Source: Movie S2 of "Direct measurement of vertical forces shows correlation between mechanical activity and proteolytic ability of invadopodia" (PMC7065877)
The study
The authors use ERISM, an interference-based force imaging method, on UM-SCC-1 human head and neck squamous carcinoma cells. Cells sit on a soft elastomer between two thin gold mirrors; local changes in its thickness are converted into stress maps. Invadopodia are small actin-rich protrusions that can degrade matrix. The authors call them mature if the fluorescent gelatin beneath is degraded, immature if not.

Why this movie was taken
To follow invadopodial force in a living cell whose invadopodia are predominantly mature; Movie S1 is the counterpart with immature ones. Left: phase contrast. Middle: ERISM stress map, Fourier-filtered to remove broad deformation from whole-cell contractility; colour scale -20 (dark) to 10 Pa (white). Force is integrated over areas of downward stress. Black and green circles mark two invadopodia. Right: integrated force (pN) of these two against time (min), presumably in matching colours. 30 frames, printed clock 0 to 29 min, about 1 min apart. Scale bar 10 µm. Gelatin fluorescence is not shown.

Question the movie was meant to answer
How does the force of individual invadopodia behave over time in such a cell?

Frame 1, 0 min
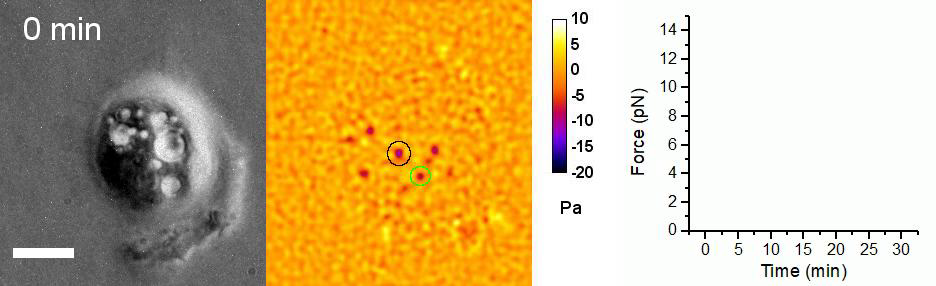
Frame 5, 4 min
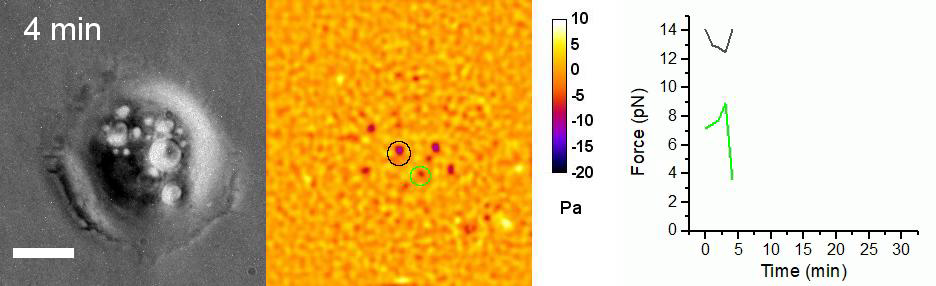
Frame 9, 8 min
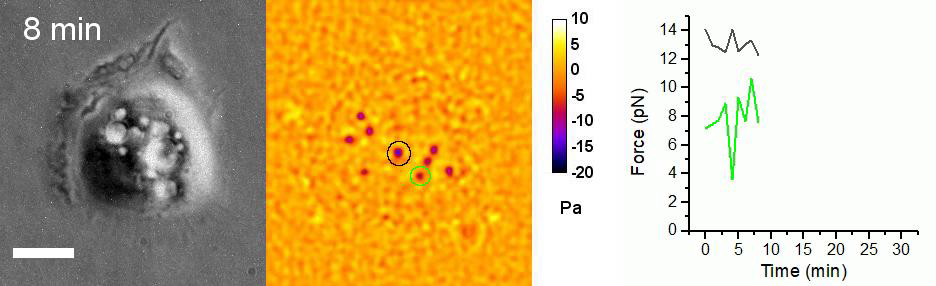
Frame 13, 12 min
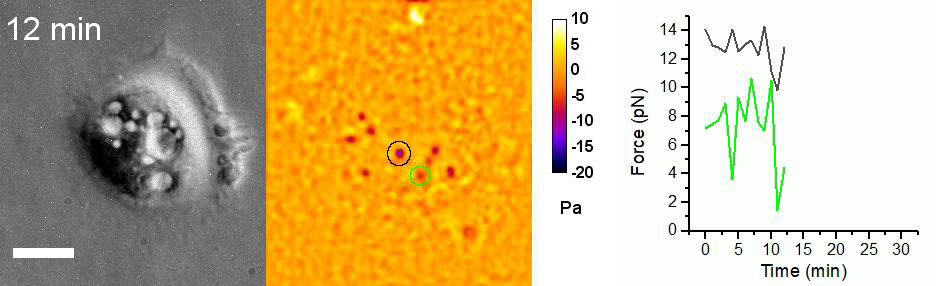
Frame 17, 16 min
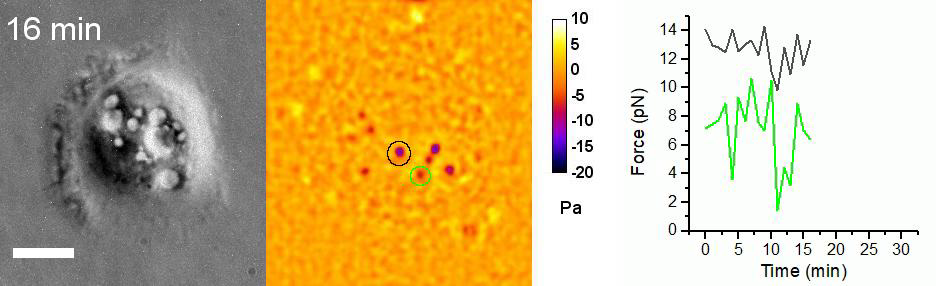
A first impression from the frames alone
The cell body sways toward each new lamella position with a lag of a few minutes, while the pressing sites stay fixed. Followed by eye, the vacuole at the lower end of the body is lowest at about 5-6 min, highest at about 14-15 min and lowest again at about 27 min, a swing of very roughly 3 then 5 µm. The lamella is at the lower end at about 1-3 min, the upper end at about 8-10 min and the lower end at about 21-24 min, so the body follows about 3-6 min later. Sideways movement looks similar: the body shifts away from the green-circled flank after the lamella visits the opposite flank at 4-7 min, and returns by about 16 min after the lamella visits the green side at 10-14 min. The notes record body shifts but not this following relation. Inference: a rotating protrusion may tow the body in a small orbit without net migration, over invadopodia that act as fixed points or are simply not coupled to it.

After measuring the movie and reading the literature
Cell body swings after its ruffling edge
In the one cancer cell that could be tested, the body moved up and down the picture a few minutes behind its ruffling edge while the small pressing spots beneath it stayed put; sideways following was not shown, and why the body moves was not tested.

First, what could not be shown. Only one cell has a travelling lamella; Movie S1 has ruffles all round and only slow drift, so nothing was repeated. Sideways following was tested and failed: r 0.11-0.37, p 0.09-0.43, and a left-right flipped lamella still scores for the vacuoles (p 0.022). Towing cannot be tested, because whole-cell traction is filtered out of the map.

What remains is a vertical swing. Four of four vacuoles rise 2.1-2.7 µm between 6 and 15 min and sink 3.7-4.4 µm by 26 min, with much smaller changes in their spacing. The dark body segment does the same. The body shifts; it is not just streaming inside, although the nucleus cannot be seen. Fixed specks and map texture rule out drift of this size.

The lamella sweeps about 300 degrees clockwise in 0-14 min, fades on the right, reappears on the left and runs back counterclockwise. 'A rotating protrusion' misses this reversal. There is no closed orbit either: the vacuoles end 2.7 µm left and 2.3 µm lower.

Body position trails the lamella by 4-5 min, strongly up-down (r 0.92-0.95), weakly sideways (0.38-0.47). Position lag alone is poor evidence, since a flipped lamella trace scores as well. Velocity is a better test: vacuoles move toward the lamella's side in 26 of 30 frames, dark body 23, halo 21, at about 0.2-0.3 µm/min. Two of three body measures beat all circular shifts (p 0.003 or less); the third ranks 3 of 30. This survives a second lamella measure and removal of the fast step at 24-27 min. Split halves are marginal, and the relation was picked from this same movie. The lag is then what one expects of a body moving toward a shifting front, needing no separate delay.

Seven of seven pressing sites stay within 0.10-0.17 µm (SD per axis), jittering mostly with the map itself. Sliding over uncoupled sites and fixed pivots fit equally.

The source paper does not report or plot this in its text, Figs 1-4 or Figs S2-S6. The nearest opened paper, PMC6799977, already has travelling fronts setting centre-of-mass movement, and PMC2581916 has edge activity going round a cell. What is left is one carcinoma cell whose body shifts over laterally fixed presses: a modest new case of a known kind. Longer recordings with a nuclear label and unfiltered maps would decide.

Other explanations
1. Coincidence of two slow up-down signals, about 25 %. For: few cycles, post hoc, one axis only, marginal halves. Against: rank 1 of 30 circular shifts for two of three body measures; time-reversed and up-down flipped lamella fail (p 0.62-0.998).
2. Common driver (rear contraction, pressure, polarity signal) moves the body and opens the lamella, about 20 %. For: velocity lag near zero, halo velocity leads, fast 24-26 min step could be a retraction. Untested.
3. Optical effect (refocus, tilt, lamella texture pulling the tracker), under 5 %. Against: fixed specks and map texture, vacuoles well inside the body.
4. Internal streaming only, under 5 %. Against: vacuoles and dark outline move together. Nucleus unseen.
5. Invadopodia as fixed pivots: cannot tell; sliding over uncoupled sites predicts the same. Spot depth against body position is mostly weak (largest of eight r = -0.68; mean depth r = -0.45), colour values only, not corrected for eight sites.

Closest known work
Nearest opened: PMC6799977, model and Dictyostelium. Same: travelling waves deform the membrane and set centre-of-mass movement. Differs: no body-versus-lamella lag, no carcinoma cell, no invadopodia.
PMC2581916 (opened): spreading fibroblasts; edge-contraction domains travel sideways, sometimes round the whole circumference. Differs: about 0.38 µm/s, much faster; passages read do not track the body.
PMC3278835 (opened): relates edge activity to cell motility; no lag behind a circling front in the passages read.
PMC4377574 (opened): invadopodia indent the nucleus; passages read do not cover the body sliding over them.
PMC4103095 (opened, no keyword match). PMC3127810 (abstract only): membrane patches guide Dictyostelium motion.
From memory, searched but not retrieved: rotating lamellipodium waves in polarizing cells; nucleus pulled toward a locally induced lamellipodium. Leads that would make the result expected.
Left as new: only the side-by-side of a shifting body and laterally fixed invadopodial presses in one carcinoma cell.

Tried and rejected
Two-axis following: tested axis by axis and not supported horizontally (p 0.27, 0.09, 0.43). Left-right flipped lamella still scores for vacuoles (p 0.022), weaker for dark body (0.10) and halo (0.07). Position lag alone: mirrored or time-reversed lamella scores 0.67 and 0.55 against 0.67, and its p is only 0.05 (vacuoles) and 0.014 (dark body). Halo as marker: vertical swing agrees, but its horizontal position is nearly in phase with the lamella (r 0.84-0.87) and its velocity leads, so partly lamella brightness. Split halves marginal. Spot depth against body position: mostly weak, mixed sign. S1: no travelling front. Leave-five-out: vacuole speed toward lamella stays 0.16-0.23 µm/min. Dropping the last two frames gives vacuole rank 2/28, p 0.01. Circle-overlay pixels picked as spots in a check were dropped; the 2.8 px jump at 3 min in a check was a registration error, absent outside the cell.

